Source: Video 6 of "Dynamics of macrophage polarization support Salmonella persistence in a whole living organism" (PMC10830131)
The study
The authors inject Salmonella Typhimurium into the hindbrain ventricle, a closed brain compartment, of anaesthetised zebrafish 2 days after fertilisation, and follow bacteria and innate immune cells in the living animal at early and late times.

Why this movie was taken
It belongs to the early-infection part. The animals are Tg(tnfa:GFP-F): cells in which the promoter of tnfa, a pro-inflammatory cytokine gene, is active make a membrane-targeted (farnesylated) GFP, shown in green. The line has no separate marker of cell type. Left panel: control larva injected with PBS. Right panel: larva injected with DsRed-expressing Salmonella, shown in red. Both are maximum projections from light sheet microscopy, one image every 5 min. The printed clock, in hours:minutes post-infection (hpi), runs from 03:00 to 10:55. Scale bars 30 µm. The ventricle is not outlined in the frames.

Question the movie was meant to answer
How does the green tnfa reporter signal behave over these hours in each larva, in which places and cell shapes is it seen, and how does it relate to the bacteria?

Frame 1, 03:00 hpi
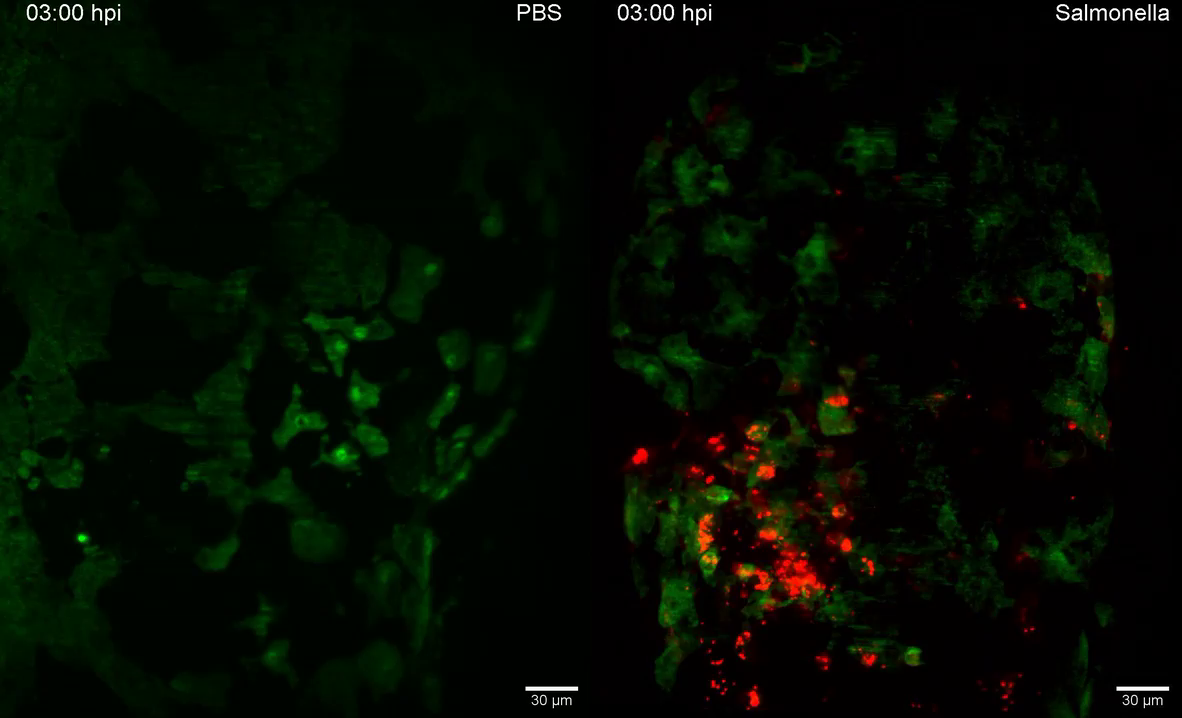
The hindbrain ventricle is a fluid-filled brain cavity lined by neuroepithelium and covered by a thin roof and skin. Macrophages and neutrophils can enter it, and in other zebrafish infections macrophages are the main phagocytes for Salmonella (PMC6688089). Flagellin induces tnfa in zebrafish embryos (PMC4514945), whereas zebrafish TLR4 does not recognise LPS (PMC6036275), so flagellin and lipoproteins are likelier triggers. The membrane-targeted GFP outlines cells that have used the tnfa promoter, but it lags transcription and outlasts it.

By 3 h, the infected larva holds many DsRed bacteria, concentrated in one dense group of clumps with scattered foci around it. Several small, rounded reporter-positive cells there overlap bacterial clumps, as expected if phagocytes have engulfed them, although a projection cannot prove that. Other clumps have no clear reporter-positive host.

Weaker signal marks broad, flat cells far from most bacteria, and similar sheets cover much of the PBS larva, so infection did not cause this pattern. They could be skin or lining epithelium, or pigment cells, since xanthophores autofluoresce in this line (PMC4521581). The PBS larva also has compact, angular cells and elongated ones near the tissue edge, from injection injury or baseline activity. The coming hours should separate infection from injection.

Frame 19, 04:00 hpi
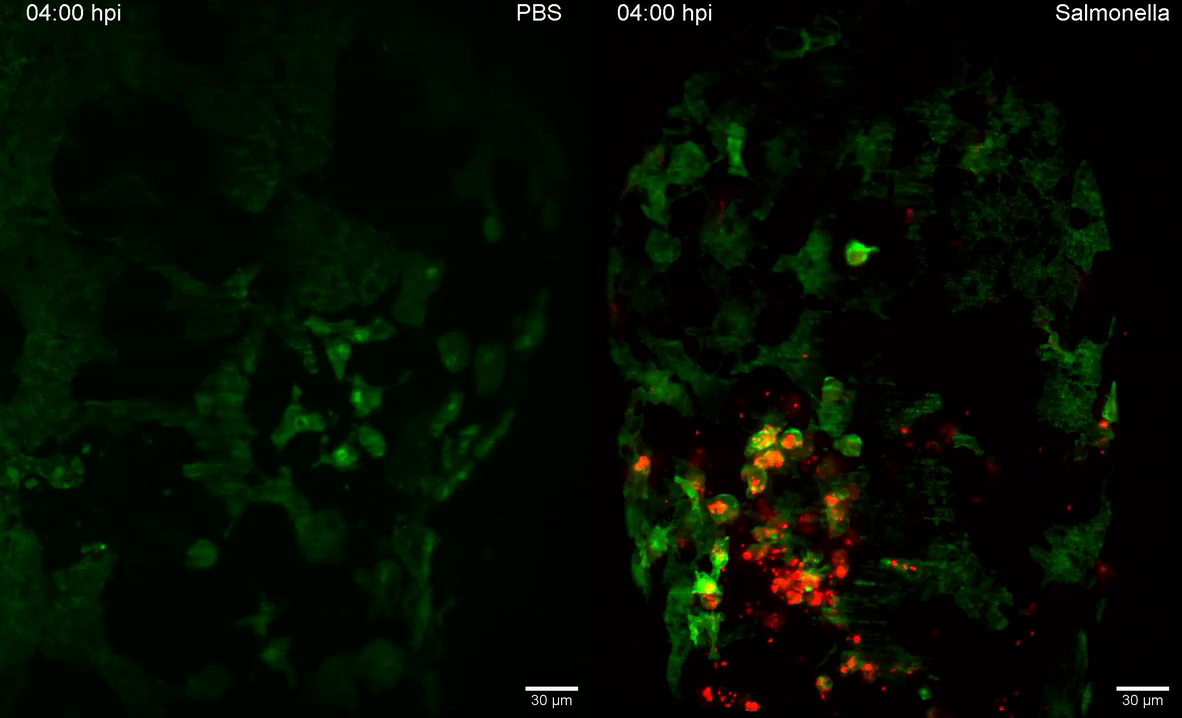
Around the bacteria, the infected larva is gaining a population of rounded, mobile cells with an active tnfa promoter. Over this hour several come to show bright membrane rims enclosing DsRed clumps, which makes uptake by phagocytes, probably macrophages, more convincing than at 3 h. Their shapes change within ten minutes, from round to tailed or spread, as in crawling leukocytes. GFP must be made and mature, so promoter activation probably began well before these rims brightened; arrival of cells already making GFP could also contribute.

Contact with bacteria does not map neatly onto reporter: much of the densest bacterial group still lacks bright rims, while a bright cell with a short protrusion, carrying some DsRed signal, appears well away from it by 03:50. A moderately bright, shape-changing cell with little DsRed also stands out among the flat cells toward the head from about 03:40, so activation is not confined to bacterial contact. The flat cells themselves do not brighten.

In the PBS larva, the angular cells stay in place and dim slightly, and one elongated cell beside them rounds up by about 03:50 without gaining total signal. Injection alone does not reproduce this rise here.

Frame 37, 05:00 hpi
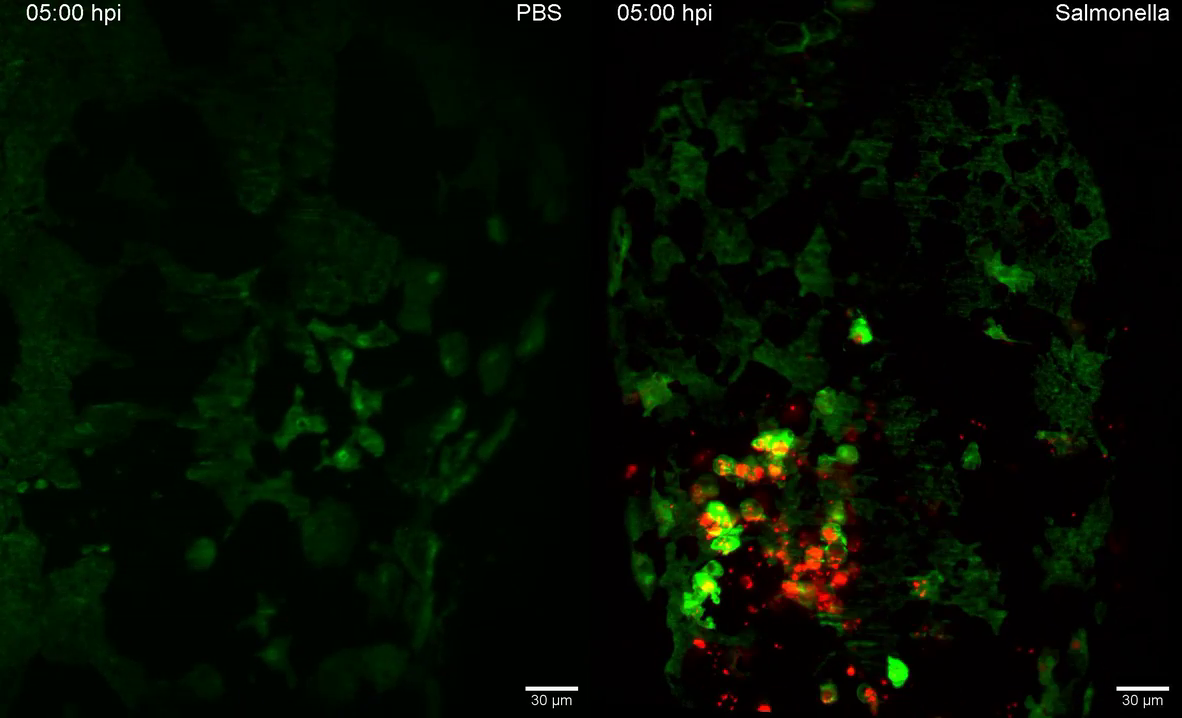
The tnfa-active phagocytes in the infected larva are intensifying and regrouping at one flank of the bacterial mass. Between about 04:20 and 05:00, rounded cells holding DsRed clumps brighten and pack into tight groups, while ragged, spreading neighbours grow brighter with much less bacterial signal. Continued GFP build-up after promoter activation probably explains part of this, and crowding in the projection adds to it.

The solitary bright cell dims at 04:25–04:35, perhaps by leaving the imaged depth, then reappears brighter and moves about 45 µm toward the main bacterial group by 05:00, still with some DsRed. Chemoattraction is plausible but untested.

Other tnfa-active cells with little DsRed crawl far from the mass. One drifts toward a lateral edge by 04:40, another crosses the flat cells opposite from about 04:35, and a third, at the hind edge of view since about 04:00, becomes very bright by 04:20. Strong reporter therefore does not require a visible load: soluble cues could have activated them, or they have digested prey.

The densest bacteria still mostly lack bright rims. The PBS cells stay in place, and the angular ones have dimmed about 15% since 03:00.

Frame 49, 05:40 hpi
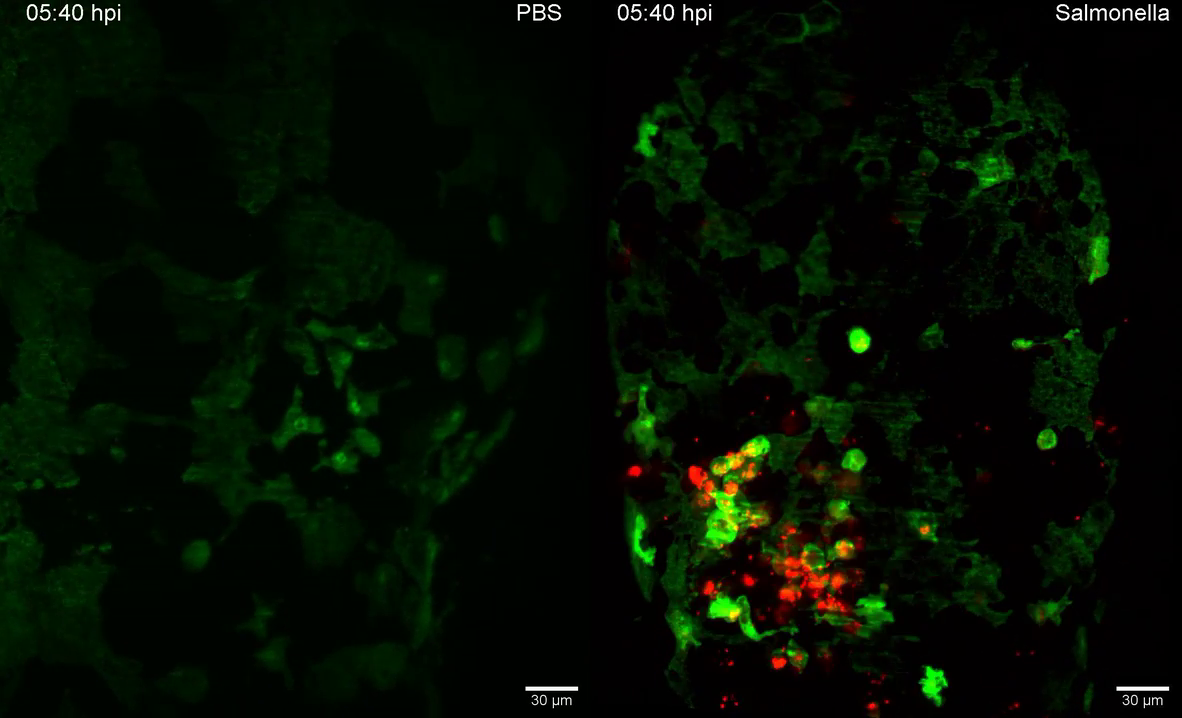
Tnfa-active cells are becoming more frequent far from the bacterial mass. One with little DsRed, already crawling across the flat cells at 04:50, covers about 90 µm by 05:25, roughly 2.5 µm/min. Another shows at one lateral edge from about 05:25, and by 05:40 others lie along the opposite edge. Some appear within about ten minutes, faster than GFP would normally accumulate, so they probably migrated into the imaged volume already reporter-positive, as macrophages do at fin wounds from 5 h (PMC4521581). Brightening flat cells remain possible in places. By contrast, the very bright, DsRed-poor cell at the hind edge stops travelling by about 05:20 and only changes shape.

At the infected flank, the tight groups loosen and re-form. One cell becomes a large rounded body with a bright rim, and another extends a long, curved process by 05:25, so these loaded phagocytes remain motile. A few cells within the dense bacterial group now show clearer rims around DsRed, but many clumps there still lack them.

The solitary DsRed-carrying cell stops advancing and alternates between rounded and short-protrusion shapes, weakening the case for sustained chemoattraction. The PBS larva is essentially unchanged.

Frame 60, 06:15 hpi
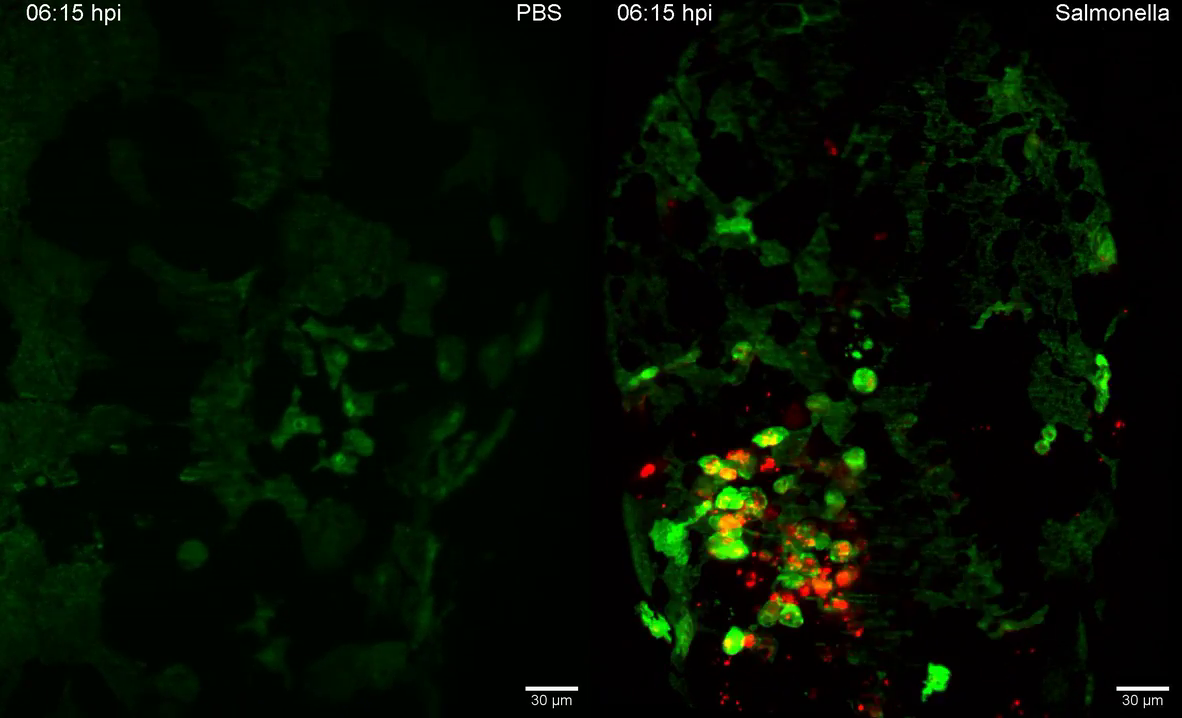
Tnfa-active phagocytes are moving further into the densest bacterial group, where more clumps now have reporter-positive rims. The long, curved cell at its edge moves inward by 05:50, and by 06:00 rounded, rimmed cells with some DsRed occupy that spot, suggesting local recruitment and uptake. Rim brightening in phagocytes already there could add to this, which would fit delayed GFP build-up.

Far from the bacteria, a bright, shape-changing cell travels about 70 µm inward in 35 min. That is roughly 2 µm/min, a plausible macrophage speed, and supports migration over brightening of a flat cell.

The solitary loaded cell tapers at 05:50, and by 06:00 a round body lies about 20 µm nearer the bacterial mass, leaving several membrane droplets behind. It may have shed trailing membrane or begun to fragment and die; the main body still holds GFP and DsRed at 06:15. Another round cell becomes a pair of bodies, by division, fragmentation or arrival of a neighbour.

The PBS larva remains unchanged.

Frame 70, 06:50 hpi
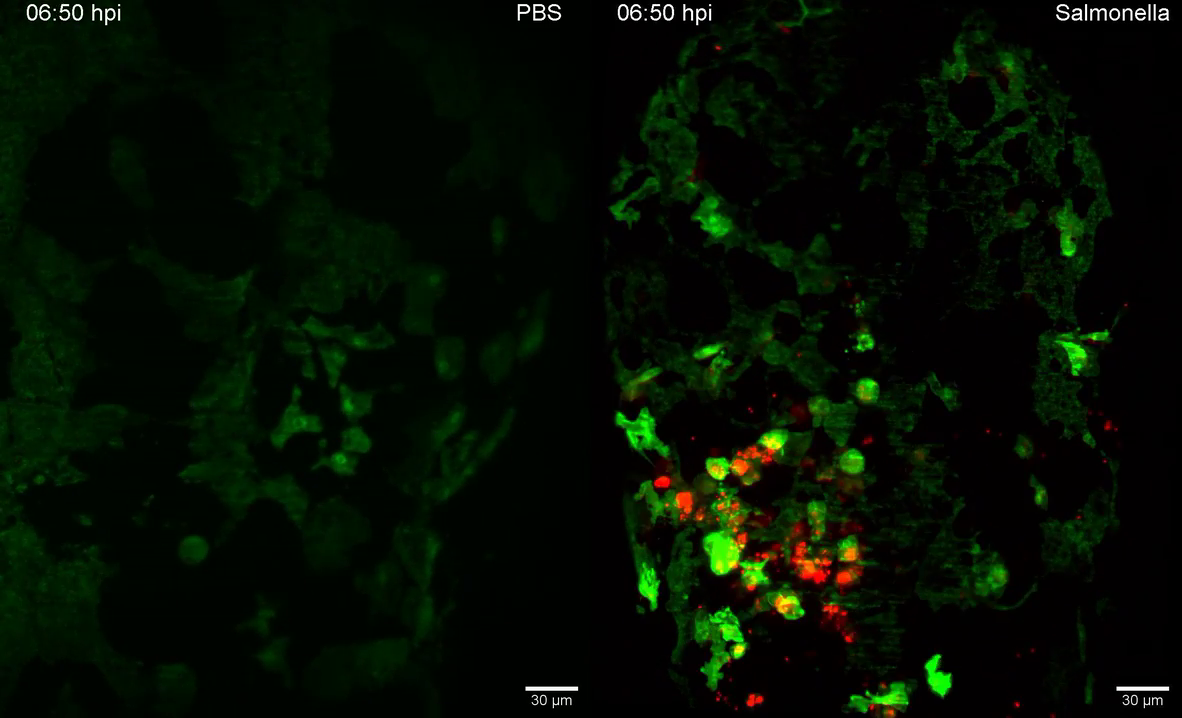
The tnfa-active phagocytes are reshuffling both themselves and the bacteria. Rounded, loaded cells at the infected flank merge into a ragged mass by 06:20 to 06:25, then into one large bright body by 06:30 that persists, through tight clustering, engulfment of one cell by another, or overlap in the projection. From about 06:30, a DsRed clump separates from it and shifts outward with little rim. A reporter-negative phagocyte may be carrying it, or it may have been released.

A ragged, DsRed-poor cell apparently leaves this flank for the lateral edge at roughly 2 µm/min, while another spreads over bacteria at the rear of the group by 06:40. In the densest group, rims have become less distinct and DsRed more granular, so the gain noted at 06:15 was not sustained.

The solitary cell stays round and dims slightly, and its droplets persist with DsRed specks nearby, favouring fragmentation over shed trailing membrane. The PBS larva is unchanged.

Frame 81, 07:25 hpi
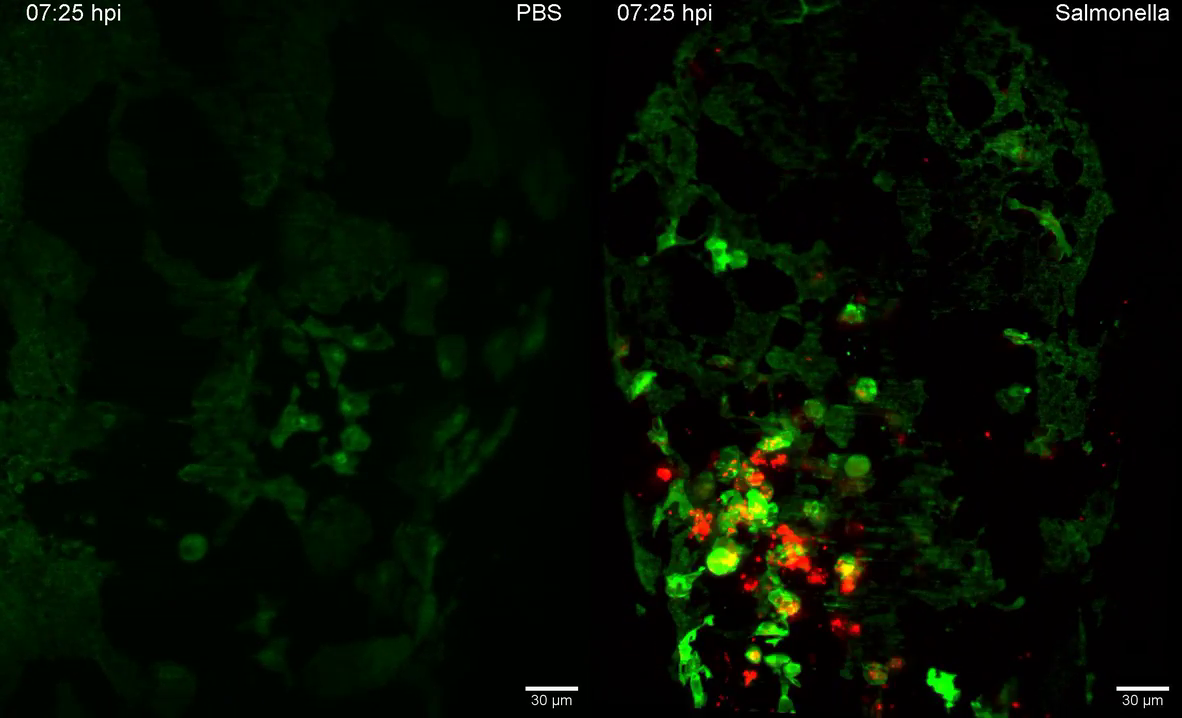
The tnfa-active phagocytes are breaking up and re-forming contacts around the bacteria. The large bright body at the infected flank broadens as a neighbour joins it at 06:55 to 07:05, then sheds reporter-positive material. By 07:25 it is one round cell beside a new DsRed-rich cluster, so it was more likely a tight cluster than a single cell.

The rimless DsRed clump travels about 50 µm along this flank by 07:10, then turns back at roughly 2 µm/min. If this is one clump, the reversal favours carriage by a reporter-low phagocyte over passive release.

At the far side of the dense group, an almost stationary loaded cell gradually gains reporter, consistent with promoter activation after uptake, while others still lack rims.

The solitary cell stays round and immobile. By 07:00 its "droplets" give way to a shape-changing body with DsRed, perhaps a phagocyte clearing debris, so fragmentation is less certain than I suggested. The PBS larva is unchanged.

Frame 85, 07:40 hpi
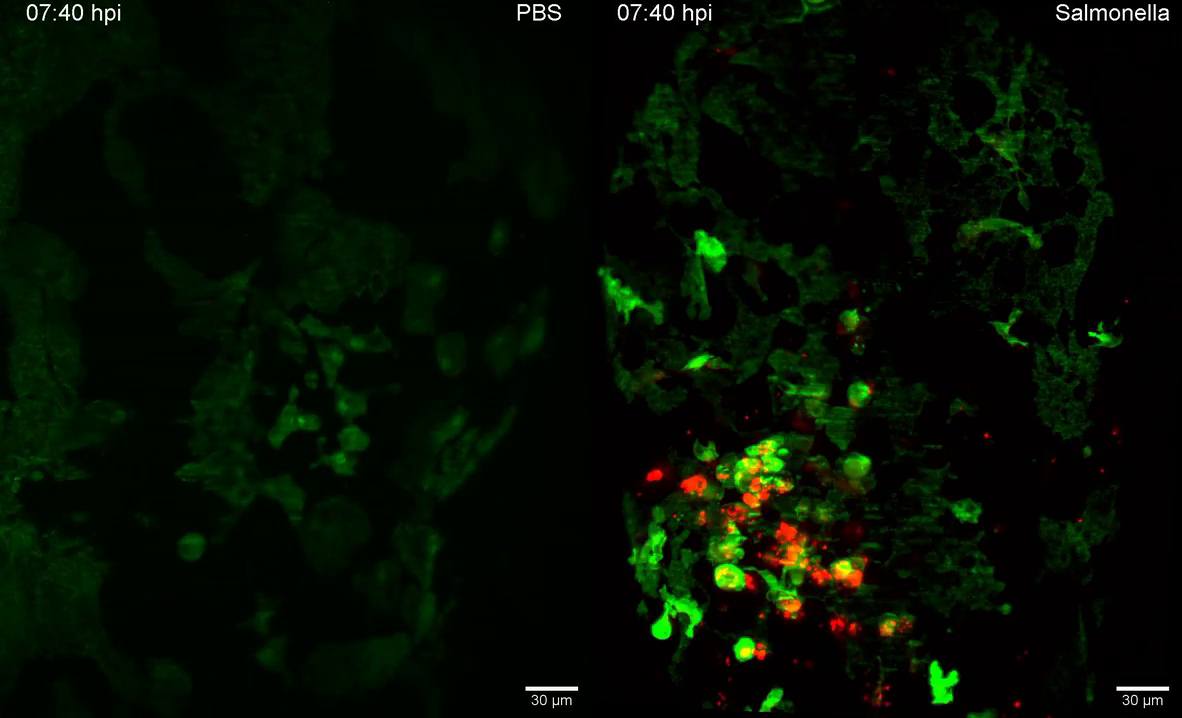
The tnfa-active phagocytes are gathering again at the infected flank. Between 07:30 and 07:40, a large bright cell disappears into a compact group of small, rimmed bodies around DsRed. This group could be several loaded phagocytes packed together or one cell holding many bacteria-filled compartments. Nearby, the isolated round cell now shows a clear rim around mixed GFP and DsRed signal, more consistent with internalised bacteria.

Below the dense group, a reporter-positive cell stretches a long process toward the bacteria by 07:35 to 07:40, as a probing macrophage would. A DsRed clump at the flank moves about 20 µm and becomes compact by 07:35 with little rim, again suggesting carriage by a reporter-low phagocyte.

Traffic continues at both lateral edges. On one side, where bright, DsRed-poor cells were last seen at 07:20, one is back by 07:30; on the other, a new one appears by 07:35. Both changes are too abrupt for new GFP synthesis and show cells moving in and out of the imaged volume. The former shrinks to a small tailed body by 07:40, so it may be leaving view. The solitary cell and PBS larva remain essentially unchanged.

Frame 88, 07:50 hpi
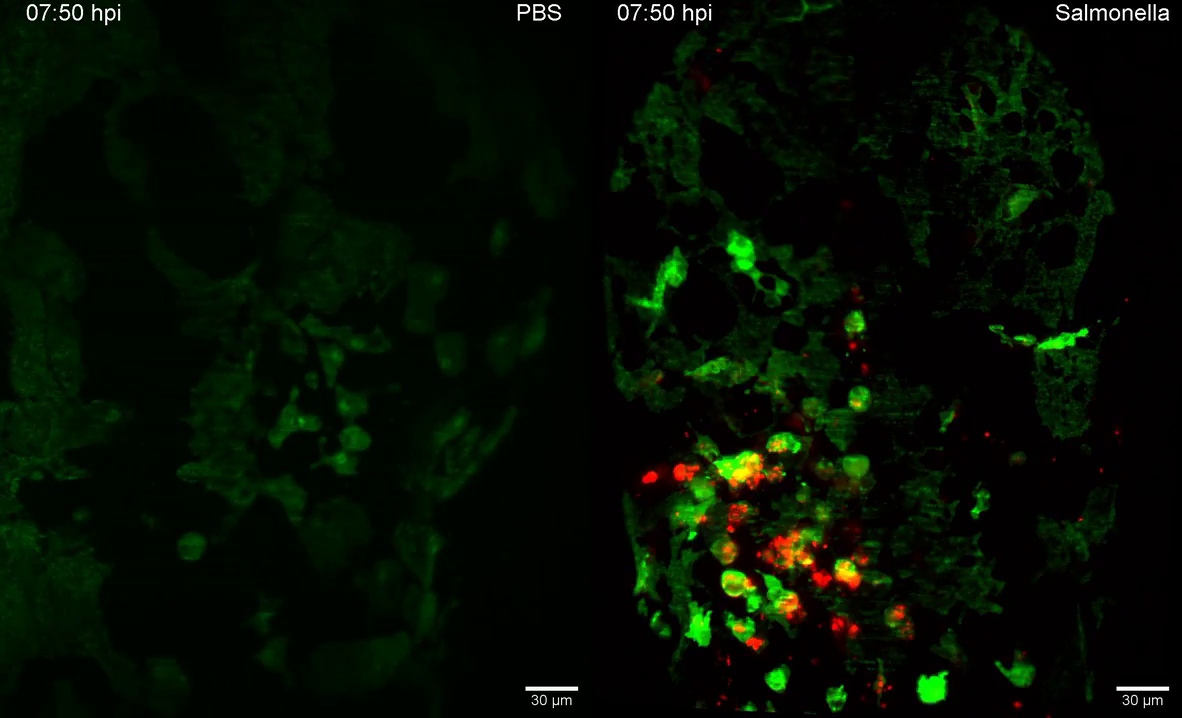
The compact group at the infected flank loosens at 07:45 and by 07:50 resolves into one large DsRed-rich body and a separate rimmed cell holding bacteria. This favours several packed phagocytes over the single multi-compartment cell I offered at 07:40. The cell beneath the dense group shortens its process and stays over a DsRed clump, as if probing has given way to holding on, while a nearby cell now shows a clear rim around its DsRed core.

Away from the bacteria, tnfa-active, DsRed-poor cells keep patrolling. One leaves a lateral edge and moves inward at roughly 2–3 µm/min, trailing a process, while its neighbour bends, then extends looped, branching protrusions. At the opposite edge, a small tailed cell enlarges and stretches inward toward another, so it was probably not leaving view if it is the one I described. These rapid shape changes fit macrophages better than epithelium.

The two DsRed clumps at the outer flank stay rimless, and the PBS larva is unchanged.

